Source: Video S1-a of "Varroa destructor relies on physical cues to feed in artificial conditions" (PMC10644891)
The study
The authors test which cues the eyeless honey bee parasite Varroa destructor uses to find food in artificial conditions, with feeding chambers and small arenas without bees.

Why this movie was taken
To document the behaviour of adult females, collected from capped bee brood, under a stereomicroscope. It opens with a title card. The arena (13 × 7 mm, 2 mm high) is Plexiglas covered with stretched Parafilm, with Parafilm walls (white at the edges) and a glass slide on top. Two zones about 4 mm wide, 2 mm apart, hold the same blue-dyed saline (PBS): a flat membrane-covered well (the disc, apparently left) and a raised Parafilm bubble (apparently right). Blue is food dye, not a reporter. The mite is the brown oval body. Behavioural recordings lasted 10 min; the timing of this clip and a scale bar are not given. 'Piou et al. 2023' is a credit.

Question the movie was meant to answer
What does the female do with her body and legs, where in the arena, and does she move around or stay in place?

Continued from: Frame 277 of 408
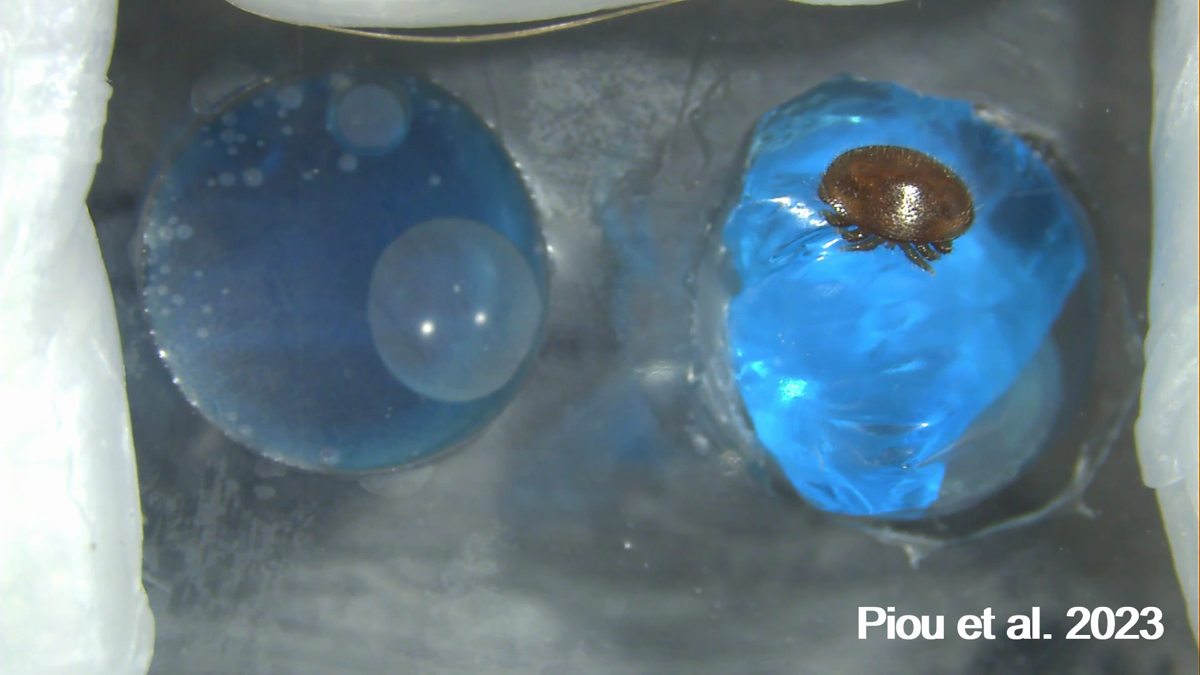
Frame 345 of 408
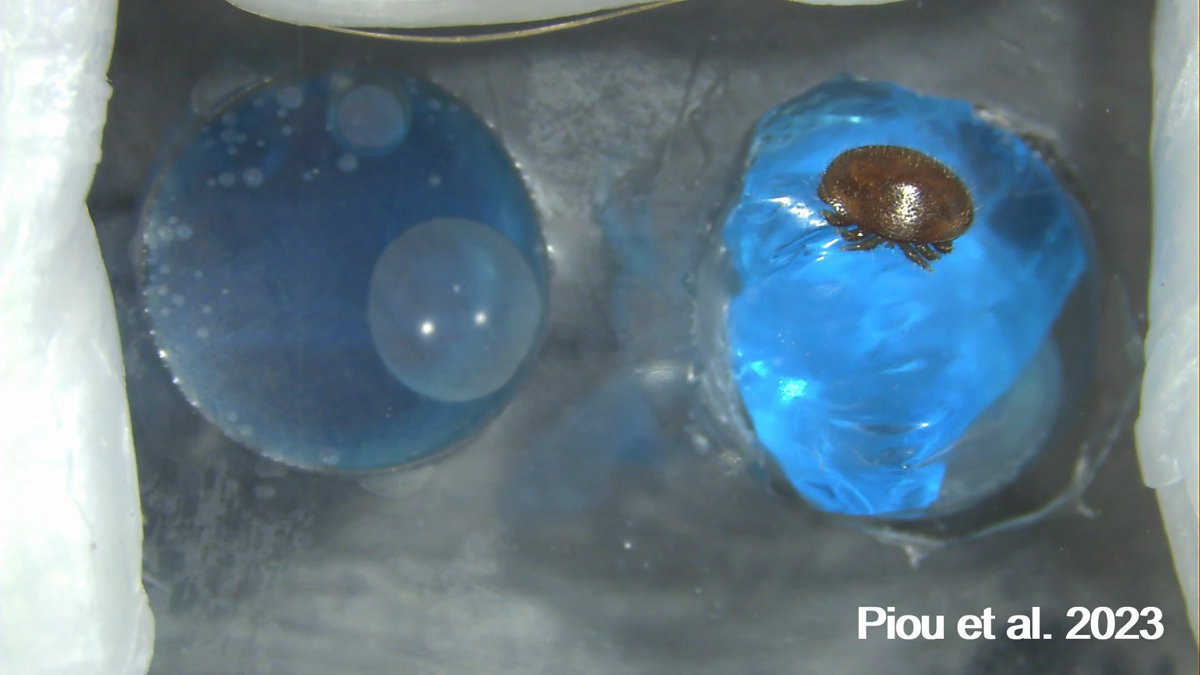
The female rests at the same site on the bubble, with no sway or step anywhere in this much longer interval. Her shield drifts by less than half a percent of its width and returns no second stroke. Her legs remain bunched under the same front edge, so she is anchored rather than searching.

Her front end is less quiet than her shield. The tips of the probable forelegs twitch slightly, for example near 279 and 300, and the forked structure between them, probably her palps, flickers faintly in shape and position. Fixed glints on the film nearby vary less. This would suit light tasting and touching of one patch while the body is held still, though the movements are near the limit of what this view resolves.

The long quiet spell argues against continuous rocking. If she pulsates, the strokes must be rare or mostly up and down, which a view from above would largely hide. The bubble neither visibly shrinks nor leaks dye near her. That doesn't exclude piercing, since her mouthparts could plug a tiny hole and the volume a mite drinks would be too small to see here.

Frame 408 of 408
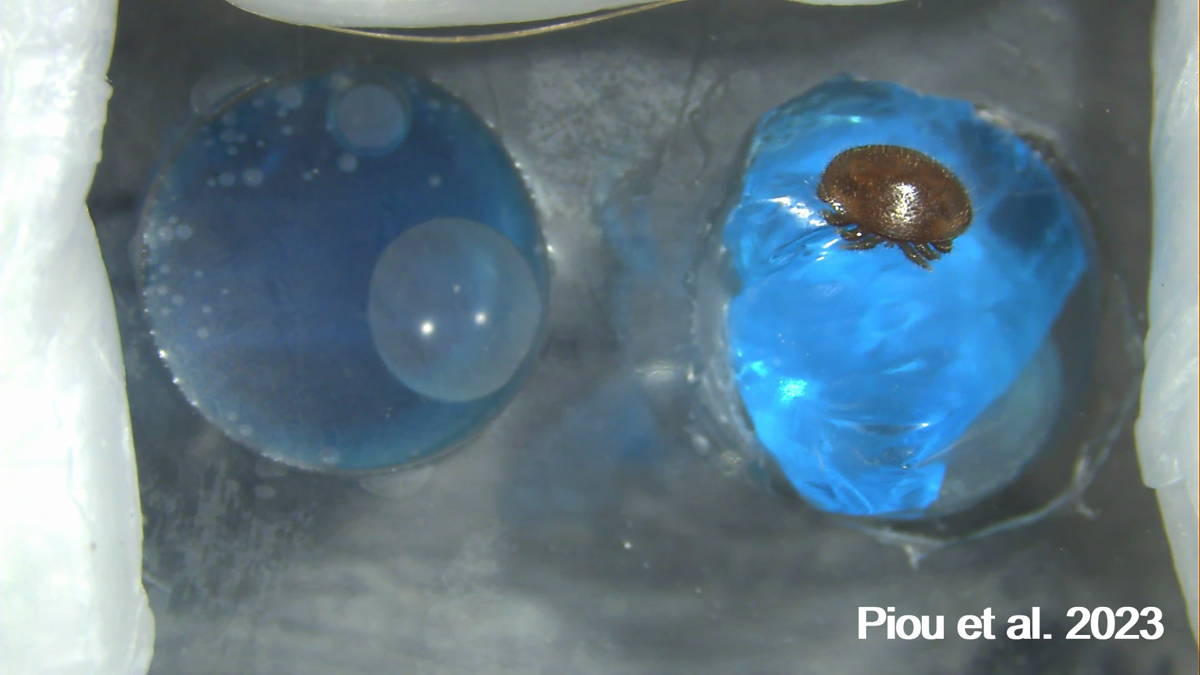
The female jerks again on the same spot of the bubble, then rests, twitches once more and ends the clip there. At 348 her shield shifts backward by between 1 and 2% of its width for a single frame while its glare fades, as if her body pitched. Her right foreleg swings forward in the same frame and her left foreleg tip moves little. By the next frame she is almost back, set about 1% toward her right; the picture texture changes slightly there, so a short cut could hide part of the recovery. After a rest of more than 50 frames, a weaker sideways twitch of under 1% passes through her shield and forelegs at 406–407.

With the sway near 264, she has now made two clear strokes and one weak one, each brief, each in place and separated by long stillness. This fits the title's "pulsating" as isolated jerks rather than continuous rocking. The changing glare suggests part of each stroke is up and down or tilting.

Such jerks could drive her mouthparts against the film, but they could also be grip adjustments. Her chelicerae are hidden and no dye is seen entering her. One female staying on the bubble can't show a preference, or that she fed.

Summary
A *Varroa* female has no eyes, so she must judge a feeding surface by touch and chemistry. From other work, she walks on six legs and raises the forelegs like antennae (PMC10290145), her foot pads grip the host's membrane while the mouthparts wound it (PMC6358713), and she can pierce Parafilm to drink (PMC10419257). No clock is shown, so times are frame numbers.

After the title card, she is already on the raised bubble (frame 185). She advances in short bursts with pauses until about 221, moving by a little under a fifth of her body width in all, and the film beside her flexes with each burst. She then settles with her legs bunched under her front edge. At 264 she jerks nearly 4% of her width toward her left within one frame and recovers about 60% of that over the next few. A smaller jerk follows at 348, backward and with a change of tilt, and a weak twitch at 406–407. Between these her shield is almost motionless. She probably moves her body by flexing legs whose foot pads keep their hold, but neither piercing nor fluid uptake is visible.

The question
The movie answers most of the question. She stands on the raised bubble, near its margin, in every frame after the titles and never on the flat well. She moves around only slightly, stepping forward until about 221, then stays at one site to the end.

What her body does there is pulse rarely: two clear brief strokes (264 and 348) and one weak one (406–407), with tens of frames of stillness between. Three events are too few to call a regular rhythm, and the recovery at 348 may cross a short cut in the recording. Her forelegs move with the strokes and twitch slightly between them, while most of the gripping feet are covered by the shield. Vertical movement is largely hidden from above. One female, already in place, shows neither preference nor feeding.

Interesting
1. The jerks may press her toward the film. The lateral clip of the same study shows a female making repeated brief jerks, mostly toward the membrane, with pauses between them. In the ventral clip the foot pads of the walking legs stay in place while the body jerks and a foreleg swings freely. I am fairly sure these are the same kind of movement, but not that they drive piercing. Filming the chelicerae during a jerk, plus a check for dye in the gut, would test it.

2. Her forelegs and walking legs seem to divide the work. The two long pointed legs beside her midline are probably forelegs, and they shift or twitch while the body is still. They may be tasting the film as she holds on with the others. Coating the forelegs, or tracking every foot from below, would test this.

3. A forked structure between the forelegs, probably the palp tips, flickers faintly during the long rest. I am only moderately sure, because it is near the limit of resolution. A closer view could show whether palp movement continues between jerks, which would favour probing or feeding over rest.

4. She settles beside folds in the film, close to the legs on her right side. Folds might offer grip or resemble the membranes between an adult bee's abdominal segments, where mites feed (PMC10811344). This is a weak guess from one mite. Smooth and creased bubbles of equal curvature could be compared.

